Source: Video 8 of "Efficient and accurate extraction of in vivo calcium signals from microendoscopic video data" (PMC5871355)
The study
The authors develop CNMF-E, a constrained matrix factorization method for separating single-neuron calcium signals from background in one-photon microendoscope videos, and compare it with existing methods, including PCA/ICA, on simulated and mouse data.

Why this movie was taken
It compares the two methods on three close, overlapping neurons in prefrontal cortex of an adult male wild-type mouse freely exploring an empty novel chamber. Neurons express the calcium sensor GCaMP6s (AAV, CaMKIIa promoter), imaged through an implanted 1 mm GRIN lens at 15 Hz. Top left: raw fluorescence. Bottom left: raw minus the background estimated by CNMF-E, labelled X 4. Middle: activity of the three neurons over space and time as extracted by CNMF-E (top) or PCA/ICA (bottom). Right: the matching traces, offset vertically. Blue, green and red mark the same three neurons in outlines and traces. The time axis is in seconds and scrolls; the black vertical line appears to mark the current frame, from 200 to 600 s. No scale bar.

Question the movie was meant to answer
How do the activity images and traces of three overlapping neurons compare between the two extraction methods?

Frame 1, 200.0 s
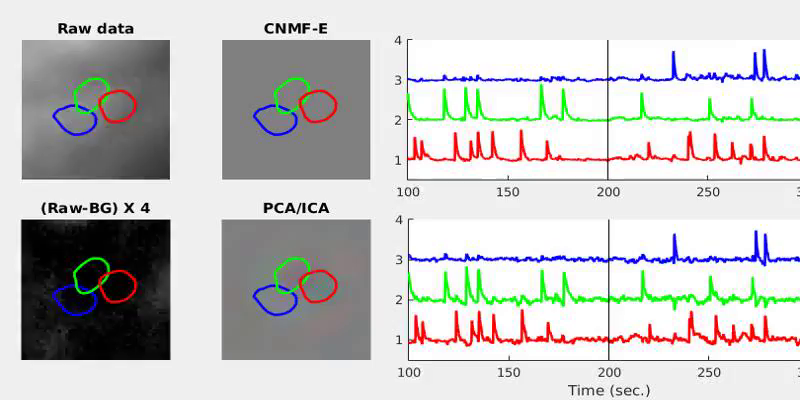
These are three neighbouring prefrontal neurons, probably pyramidal cells since the CaMKIIa promoter favours excitatory neurons, in a mouse exploring a new chamber. When such a cell fires, voltage-gated channels admit calcium, which binds GCaMP6s and brightens it. Pumps and buffers then clear the calcium, so a burst typically reads out as a fast rise and slower decay, as in the sharp-fronted, tailing transients here. One-photon light also excites out-of-focus cells and neuropil, and the cell bodies overlap in projection, so each pixel mixes several sources. The experiment asks how well each method assigns that mixed light to individual neurons.

At 200 s all three neurons are quiet. The raw image holds only diffuse glow with no distinct somata, and the outlined cells are dark once background is subtracted. The middle-trace and bottom-trace neurons fired repeatedly over the previous 100 s, last at about 178 and 170 s, whereas the top-trace neuron showed no large transient, so its activity is sparser. Both methods recover similar major events, but at this silent moment CNMF-E's activity image is flat, while PCA/ICA leaves faint mottling and a noisier baseline with dips below rest. Those are more likely residual mixing or noise than calcium changes in these cells.

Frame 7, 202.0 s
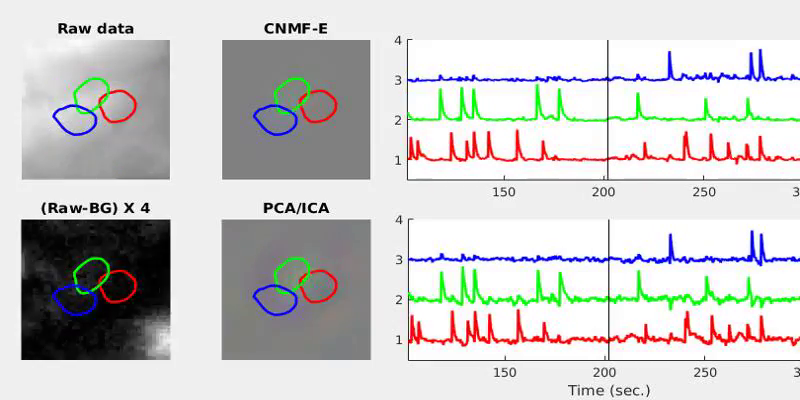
The three neurons stay quiet while the tissue around them brightens. Most of the raw rise comes within the first 0.7 s and spreads across the whole field without outlining any cell body. It is probably summed GCaMP6s signal from out-of-focus cells and neuropil active together, although blood flow or slight tissue movement could also contribute. CNMF-E assigns this shared light to background: after subtraction the three outlined cells remain dark, and their traces stay near baseline with no transient.

By 201.7 s a separate compact source has brightened at the field edge, beyond the bottom-trace neuron, and it is still bright at 202 s. It is probably another neuron firing, since it survives background subtraction, but the field edge cuts it off. CNMF-E's three-cell image stays flat, as it should. PCA/ICA's faint mottling shifts while these cells are silent, supporting the earlier reading of residual mixing or noise.

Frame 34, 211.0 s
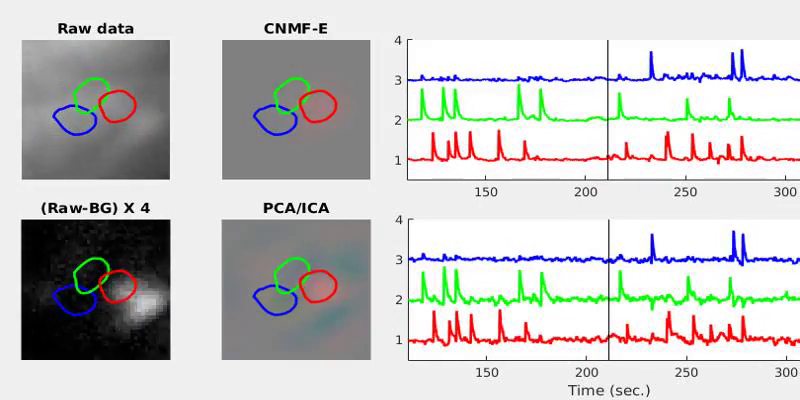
A neighbour just outside the bottom-trace neuron becomes active, while the three outlined cells produce no large transient. Its light is faint at 208-209.3 s, then strong at 211 s, when it is visible even in the raw image. Because it is brightest beyond the outline and only spills into it, it is probably a fourth neuron loading with calcium, its blurred or overlapping light contaminating the bottom-trace neuron's pixels. CNMF-E credits that neuron with only a very faint signal, which could be leakage or a weak response. PCA/ICA shows a diffuse positive signal around it with opposite-sign patches alongside. A similar pattern at 205 s, without this bright neighbour, suggests imperfect unmixing rather than real inhibition.

The edge source, brighter still at 203.3 s, has largely faded by 205 s, consistent with calcium clearance after a burst. The shared tissue glow also falls from its peak near 202 s, mostly over the next five seconds, so the earlier field-wide rise was transient.

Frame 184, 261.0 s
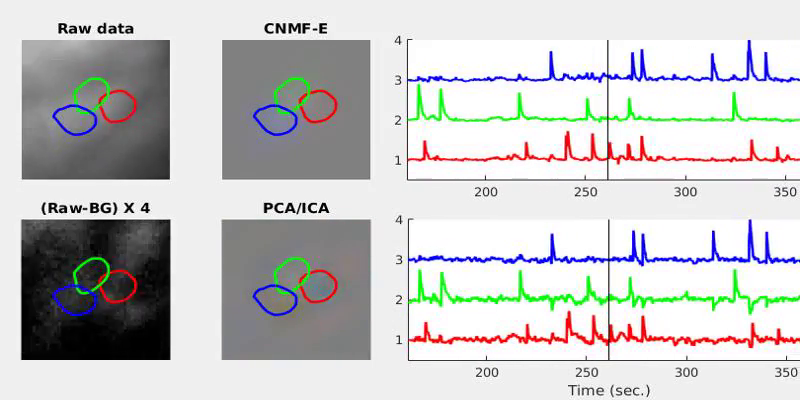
All three neurons fire during this interval, mostly at different times. The traces place the middle-trace neuron's transients near 217 and 251 s and the bottom-trace neuron's near 220, 241 and 254 s. The top-trace neuron, silent for over 100 s, fires near 233 s. Close neighbours therefore keep separate activity patterns, and their calcium is largely cleared by 261 s. Two unoutlined sources are also busy: the fourth neuron peaks near 213-214 s and brightens again near 233 and 241-244 s, and a diffuse source beside the middle- and top-trace neurons, probably an out-of-focus cell, glows at 244-247 s and more strongly at 257-258 s.

Both methods find the outlined cells' events but disagree around them. As the top-trace neuron fires, PCA/ICA's middle trace dips below rest while CNMF-E's stays flat, so the dip is probably subtracted neighbour light, not inhibition. At 244 s PCA/ICA still shows the bottom-trace cell active while the brightest light lies outside it, and its 241 s transient decays more slowly than CNMF-E's, strengthening the contamination reading. CNMF-E is not clean either: from about 240 s its top trace has small bumps that PCA/ICA largely lacks. They tend to follow light inside that outline, some of it from the diffuse source or the middle-trace neuron, so residual background is likelier than weak firing.

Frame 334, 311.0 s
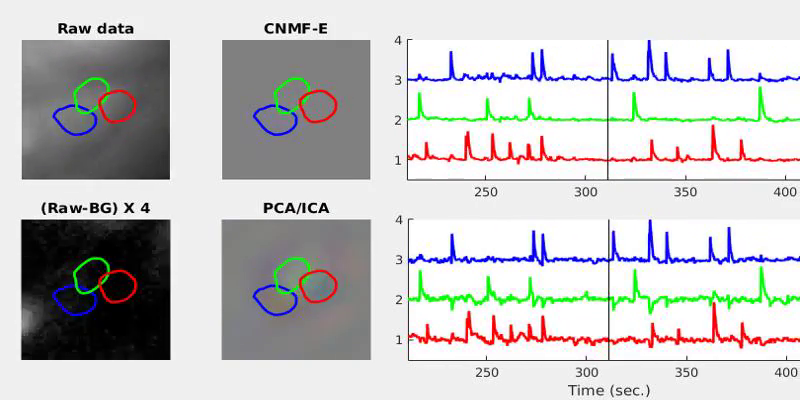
The three neurons fire in a tight cluster, then fall silent together for about 30 s. The bottom-trace neuron leads near 262 s; by 271-274 s all three have fired within seconds of each other, and the top- and bottom-trace neurons fire again almost together near 278 s. Shared cortical input could explain this clustering, but the movie cannot test that. At 277.7 s, GCaMP6s light fills the bottom-trace neuron's outline while the surrounding tissue also glows, and CNMF-E localizes its activity to that cell. PCA/ICA finds it too, but adds widespread opposite-sign patches, including a negative signal over the top-trace neuron just before that cell's own transient.

The fourth neuron tests the bottom-trace assignment directly. It bursts strongly at 267-268 s, brightest outside the outline. PCA/ICA gives the bottom-trace neuron a clear bump, CNMF-E about half as much, so both probably leak but CNMF-E less.

PCA/ICA's middle trace again dips after 272 s as the top-trace neuron fires, supporting the subtraction reading. During the silence, sources at the field edges still brighten, including one beyond the top-trace neuron at 311 s, so the quiet is not tissue-wide. CNMF-E's traces stay nearly flat; PCA/ICA's small middle-trace bump near 300 s has no CNMF-E counterpart and is probably residual mixing.

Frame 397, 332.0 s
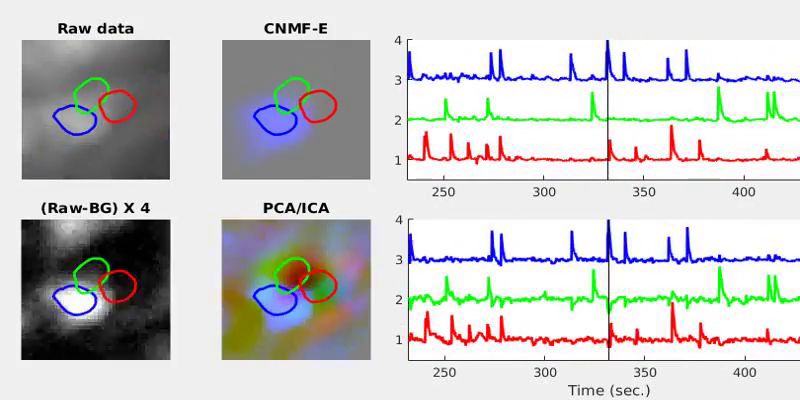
The silence ends as two of the three neurons resume firing, at separate times. The top-trace neuron fires near 313 s, the middle-trace neuron near 324 s, and the top-trace neuron again near 331 s, with its largest transient so far. Each of the first two transients clears within about 4 s, leaving the cell dark. The last loads enough calcium, probably from a longer or denser spike burst, for the soma to stand out even in the raw image. Its light spreads past the outline, while both outlined neighbours stay comparatively dark; the traces place the bottom-trace neuron's own transient about a second later.

CNMF-E assigns this light to the top-trace neuron alone. PCA/ICA finds the same cell but puts strong opposite-sign signal over both neighbours, and its middle trace dips sharply, the clearest support yet for subtraction rather than inhibition. Faint light in the top-trace neuron at 325 s could be weak firing or spillover.

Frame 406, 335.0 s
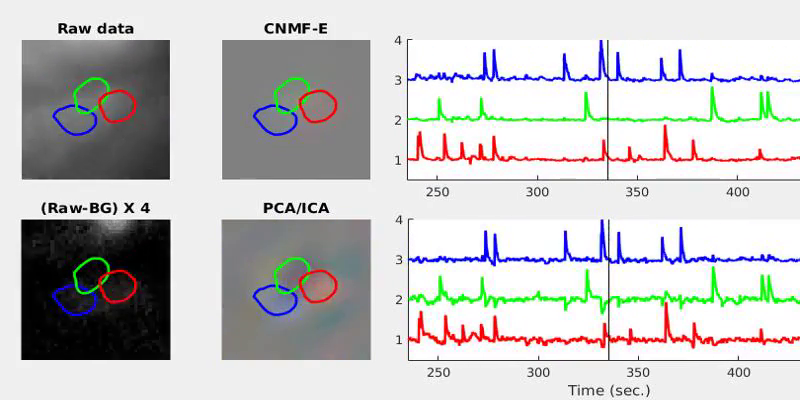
Activity passes from the top-trace neuron to the bottom-trace neuron, and then both go quiet. By 332.7 s the top-trace neuron has lost most of its GCaMP6s signal while the bottom-trace neuron has brightened, confirming the transient its trace predicted. The middle-trace neuron, which overlaps both, stays comparatively dark. The bottom-trace cell is only faintly bright at 334 s and dark by about 334.7 s, as expected once firing stops and calcium is cleared. Firing under a second apart could reflect shared input or a connection, or be coincidence; one sequence cannot decide.

CNMF-E hands the light from one cell to the other with a brief overlap, then goes flat. PCA/ICA also finds the handover, but adds opposite-sign patches beside the bottom-trace neuron and keeps a weak signal there at 335 s, when the subtracted image is dark, probably residual mixing. A source at the field edge beyond the middle-trace neuron stays bright, so the quiet is local.

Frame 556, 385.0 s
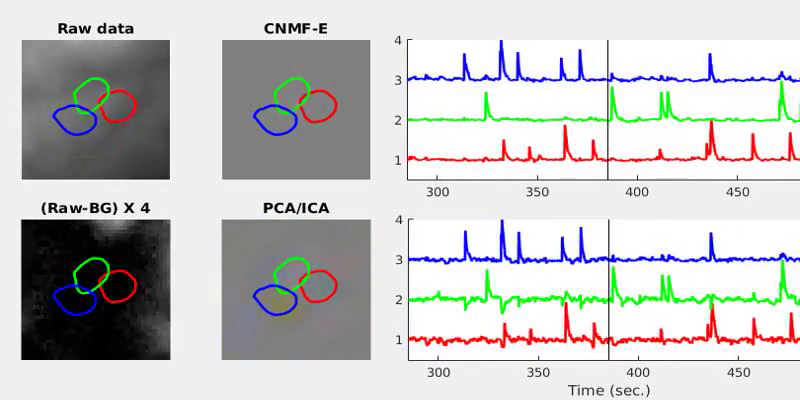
Two of the three neurons keep firing while the middle-trace neuron stays silent. The traces place the top-trace neuron's transients near 340, 362 and 371 s, and the bottom-trace neuron's near 346, 364 and 378 s. The top-trace cell leads each time, but delays of about 2 to 7 s are too long and variable to suggest a direct synaptic link; loosely shared drive or chance is likelier. By 385 s all three cells are dark, their calcium largely cleared. Sources at the field edges brighten and fade at different times, so the surrounding network remains active.

At 376.7 s diffuse GCaMP6s light surrounds the bottom-trace neuron, probably from neighbours or neuropil, but the cell has not yet fired. CNMF-E stays flat. PCA/ICA turns this cell negative with positive patches around it, reversing the earlier pattern, and its trace dips just before the 378 s transient. Surrounding light probably falls on negative weights in that component, so the dip need not mean inhibition.

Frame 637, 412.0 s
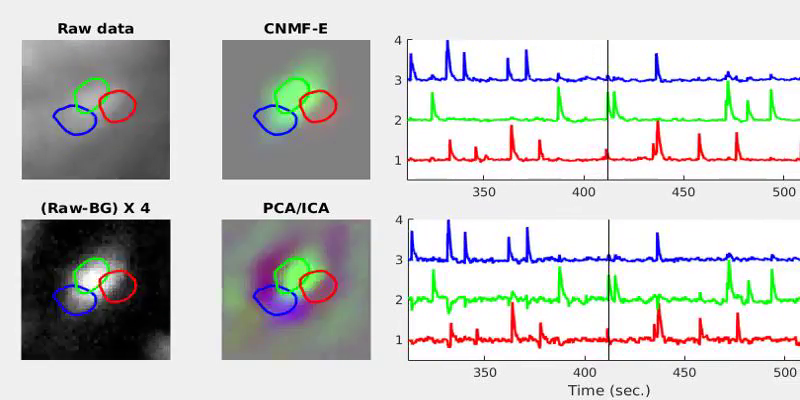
The middle-trace neuron breaks a silence of about a minute, with traces placing transients near 387 and 411-412 s. GCaMP6s light in its soma is already faint at 389.3 s and gone by 394 s, consistent with calcium clearance. By 412 s the cell has loaded strongly again, and its light spreads into both neighbours' outlines. CNMF-E assigns nearly all of it to this neuron, while PCA/ICA surrounds the cell with opposite-sign signal, including over part of the top-trace neuron. CNMF-E's top trace shows a small bump near 387 s, probably residual spillover, although weak firing is possible; near 412 s any bump is hard to tell from noise.

The bottom-trace neuron also responds, weakly and first. At 411 s light fills its outline while the middle-trace soma is still dark, and both methods report a small transient. It is therefore probably a real response rather than light shared from the middle-trace cell.

At 392 s and again at 398-400 s the diffuse source beside the middle- and top-trace neurons brightens, probably another cell out of focus. CNMF-E stays flat; PCA/ICA gives a weak mixed-sign pattern. The whole field brightens within about a second near 401 s without these three cells firing, and is already fading by 403 s, so that glow comes from elsewhere.

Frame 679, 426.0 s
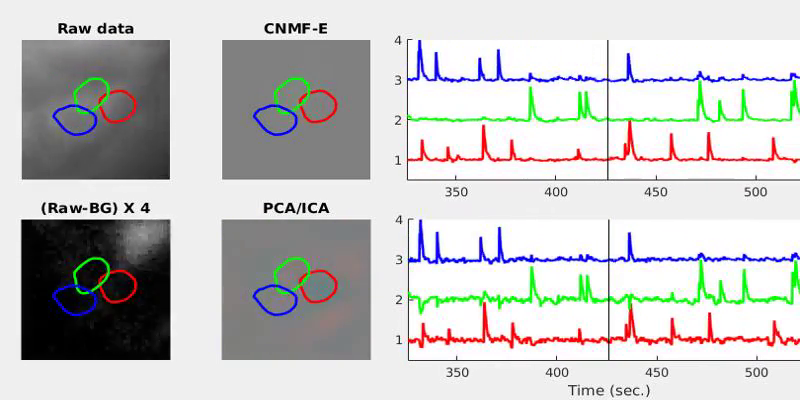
The middle-trace neuron fires a second burst about 3 s after its first, then all three cells fall silent. Its soma is almost dark by 414.3 s, so most of the first calcium load had been cleared before the trace rises again near 415 s. Only a faint trace of that second load remains at 416.7 s, and it is gone by 419 s.

The repeat tests the earlier doubts. The bottom-trace neuron shows no comparable bump at 415 s although the middle-trace neuron is at least as bright as at 412 s, which again argues that the 411 s response was its own. In CNMF-E, the top trace barely leaves its baseline at 415 s, so this second burst does not settle whether the earlier bump was spillover or weak firing.

By 418-419 s the diffuse source beside the middle- and top-trace neurons brightens again and soon fades; at 426 s another at the field edge lights up, probably another neuron. CNMF-E stays flat through both, while PCA/ICA shows weak mixed-sign mottling, as expected from residual mixing.

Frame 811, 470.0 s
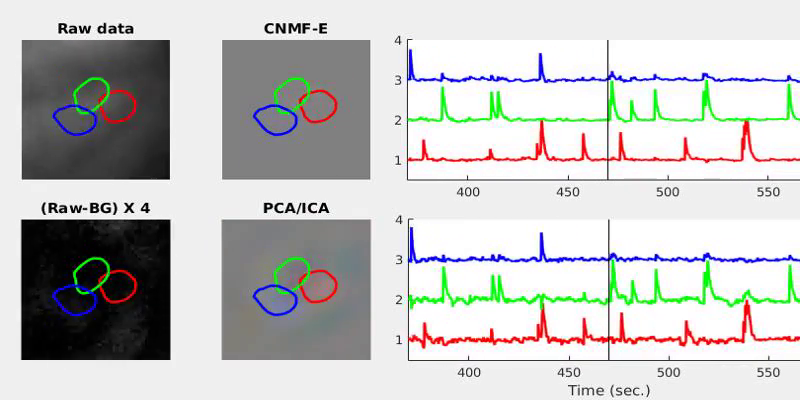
The top- and bottom-trace neurons fire in a tight cluster while the middle-trace neuron, which overlaps both, stays silent. The traces show a small bottom-trace transient near 434-435 s, then large ones in both cells near 436-437 s. The bottom-trace cell fires again alone near 458 s. Shared input could explain the near-coincidence, but the order has varied across the movie, so a fixed link is unlikely. All three cells are dark by 440.7 s, so most of that calcium was cleared within about 4 s.

PCA/ICA's middle trace dips as the top-trace neuron fires near 437 s, but shows a small bump when the bottom-trace neuron fires alone near 458 s. CNMF-E's is flat at both, so the neighbours probably leak in with opposite signs.

At 433.3 s light outside the top-trace neuron gives that cell a weak PCA/ICA signal before it fires, probably contamination. Another source brightens at the field edge beyond the middle-trace neuron at 462.7 s and is gone by 470 s; CNMF-E ignores both.

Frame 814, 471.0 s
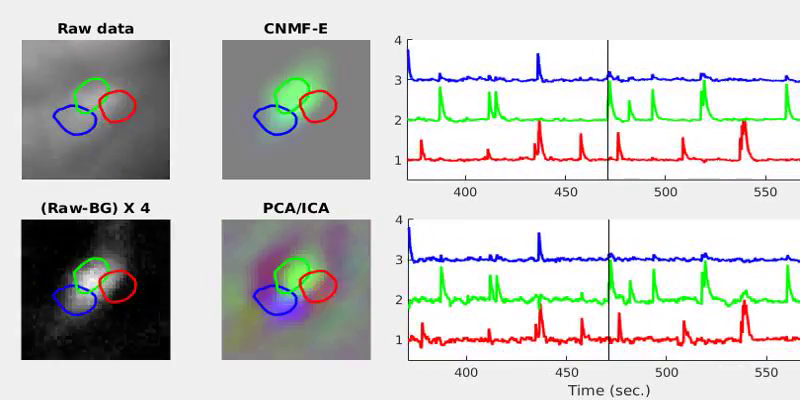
The middle-trace neuron ends a silence of about 55 s with a strong burst, and the tissue around it brightens at the same time. Its soma goes from dark to bright within about 0.7 s, a fast rise that fits calcium entering during a dense group of spikes, and the traces place the peak near 472 s. The raw glow rises across the whole field, probably from out-of-focus cells and neuropil active together, so this cell may be joining a wider network event.

Light also spreads into the top-trace neuron's outline, but the bottom-trace cell stays mostly dark away from their shared border. CNMF-E assigns nearly all the light to the middle-trace neuron, leaving a faint top-trace signal. PCA/ICA gives the top-trace cell a clearer positive signal and rings the firing cell with opposite-sign patches. Both top traces show only a small bump, which could be weak co-firing or the spillover suspected earlier.

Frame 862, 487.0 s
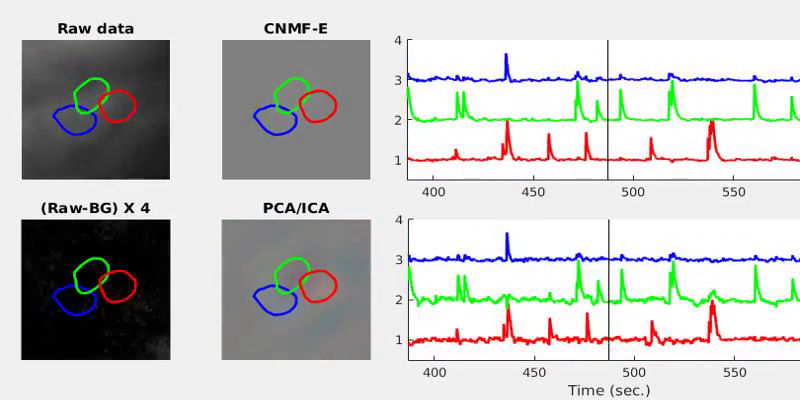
The middle- and bottom-trace neurons alternate, then all three fall silent. The middle-trace neuron peaks near 472 s and is only faintly bright by 473.7 s, as expected when spiking stops and calcium is cleared. The traces then place a bottom-trace transient near 476-477 s, and that cell is faint by 479 s. The middle-trace neuron fires a smaller burst near 482 s, its soma bright at 482 s and almost dark by 484.3 s. The raw glow has also dimmed by 487 s, so the field-wide rise was transient.

This repeat refines the spillover question. The 482 s transient is about half as large as the one at 472 s, and CNMF-E's top-trace bump also shrinks to about half. A bump that scales with the neighbour's burst fits a roughly fixed leak, so weak co-firing is not needed. PCA/ICA shows almost no top-trace signal this time, so other shared light could have added to its signal at 471 s. PCA/ICA still rings the firing cell with opposite-sign patches. Sources at the field edges brighten and fade separately, while CNMF-E's image is flat at 487 s.

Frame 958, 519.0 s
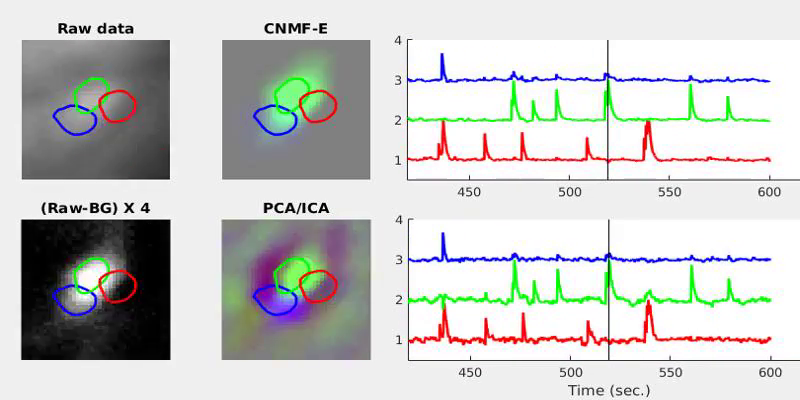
The middle-trace neuron fires a burst near 494 s, goes quiet, then loads much more calcium from about 518 s. Its soma is dark by 497.7 s, so the first load was cleared within about 4 s. At 519 s its stepwise rise suggests successive groups of spikes adding calcium before the last load clears, and GCaMP6s light is visible even in the raw image. The bottom-trace neuron fires alone near 509 s and is now mostly dark.

The surrounding glow does not build steadily towards this burst. It rises by 502 s, stays up, falls by about a third near 517-518 s, and jumps again only by 519 s, when the soma is already strongly bright at 518 s. Wider network light therefore follows this burst's onset rather than leading it.

CNMF-E gives the top-trace neuron only a faint signal; PCA/ICA gives it a stronger one and opposite-sign patches. Small top-trace bumps recur near 494 and 519 s, larger with the stronger burst, again as spillover would predict.

At 508.3 and 513.7 s, PCA/ICA makes the dark bottom-trace cell weakly negative, again fitting surrounding light rather than inhibition.

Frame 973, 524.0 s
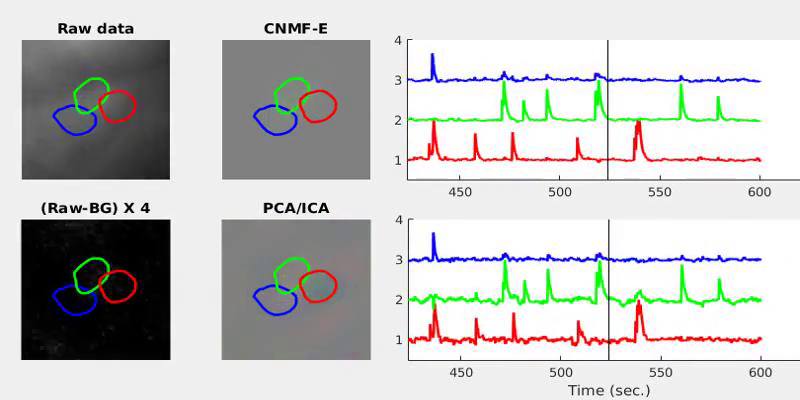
The middle-trace neuron stops bursting and clears its calcium, leaving all three cells silent. Its soma is still strongly bright at 520 s, much dimmer by 520.7 s, faint at 522.3 s and essentially dark by 524 s. This quick fall with a weaker tail fits pumps and buffers lowering calcium as GCaMP6s releases it; no new rise interrupts the decay. The raw glow dims too, though unevenly, so its jump at 519 s was transient, as around the 471 s burst.

Light inside the top-trace neuron's outline fades alongside the middle-trace cell, as spillover would. Its PCA/ICA signal, however, is mostly gone by 520.7 s, while the middle-trace signal remains clear, so a brief weak response or other shared light is still possible.

PCA/ICA's opposite-sign patches shrink as the middle-trace signal falls, which suggests they are negative weights scaled by that component rather than inhibited neighbours. At 524 s CNMF-E is flat, while PCA/ICA keeps only faint mottling near the dark bottom-trace cell.

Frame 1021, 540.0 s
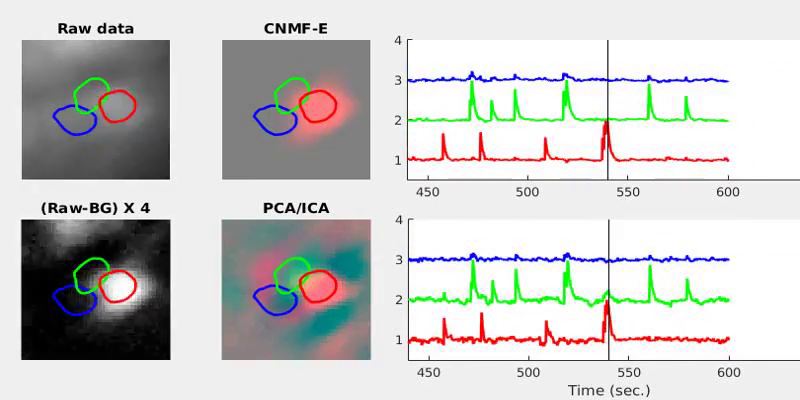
The bottom-trace neuron ends about 28 s of its own silence with a strong burst, while its two overlapping neighbours stay quiet. Its soma is faint at 537.3 s and bright even in the raw image by 540 s. The stepwise trace suggests several groups of spikes, with calcium entering faster than pumps can clear it. The raw glow is already raised by 536 s, before this soma lights, and changes little as the burst builds, while a field-edge source brightens from about 538 s. Wider network activity may accompany the burst, but their time courses differ.

CNMF-E assigns the light, including its spread past the outline, to this neuron alone. PCA/ICA flanks it with strong opposite-sign patches and adds a middle-trace bump that CNMF-E lacks. That bump is larger than the one near 458 s, as is the burst, which supports positive leakage from this neighbour.

The diffuse source beside the middle- and top-trace neurons brightens again from about 529 to 532 s and is gone by 534.7 s. CNMF-E stays flat, while PCA/ICA's middle trace dips and its image turns weakly mixed-sign, consistent with an out-of-focus cell falling on that component's negative weights.

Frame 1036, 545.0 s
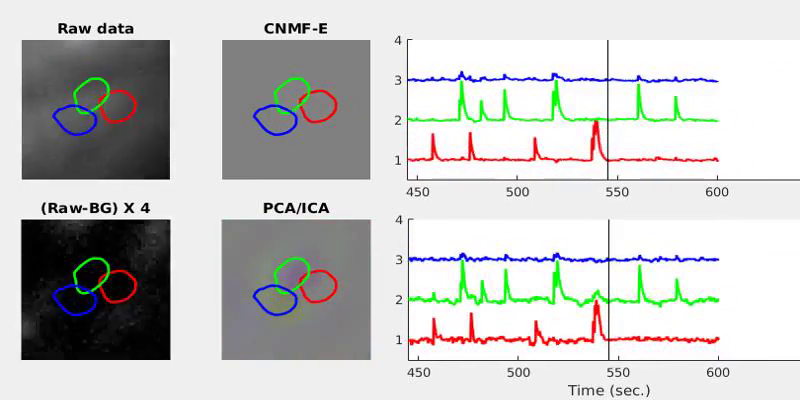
The bottom-trace neuron stops bursting and clears its calcium, returning all three cells to silence. Its soma drops to about half of its displayed brightness by 541 s, about a quarter by 542 s and near dark by 543 s. With no new rise interrupting the fall, calcium removal and GCaMP6s unbinding probably dominate. The field-edge source and, more slowly, the raw glow dim over the same seconds, consistent with wider activity ending, although shared timing alone cannot prove it.

By 542 s light just beyond the bottom-trace outline is as bright as the light inside it, perhaps partly from another source near the fourth neuron. CNMF-E still credits the bottom-trace neuron with a faint, fading signal; PCA/ICA keeps a stronger one with opposite-sign patches, so the outside light may be prolonging it. The patches and the middle-trace bump fade together with this burst, again supporting leakage rather than responses in the neighbours. At 545 s faint PCA/ICA mottling returns over dark cells, as expected from residual mixing or noise.

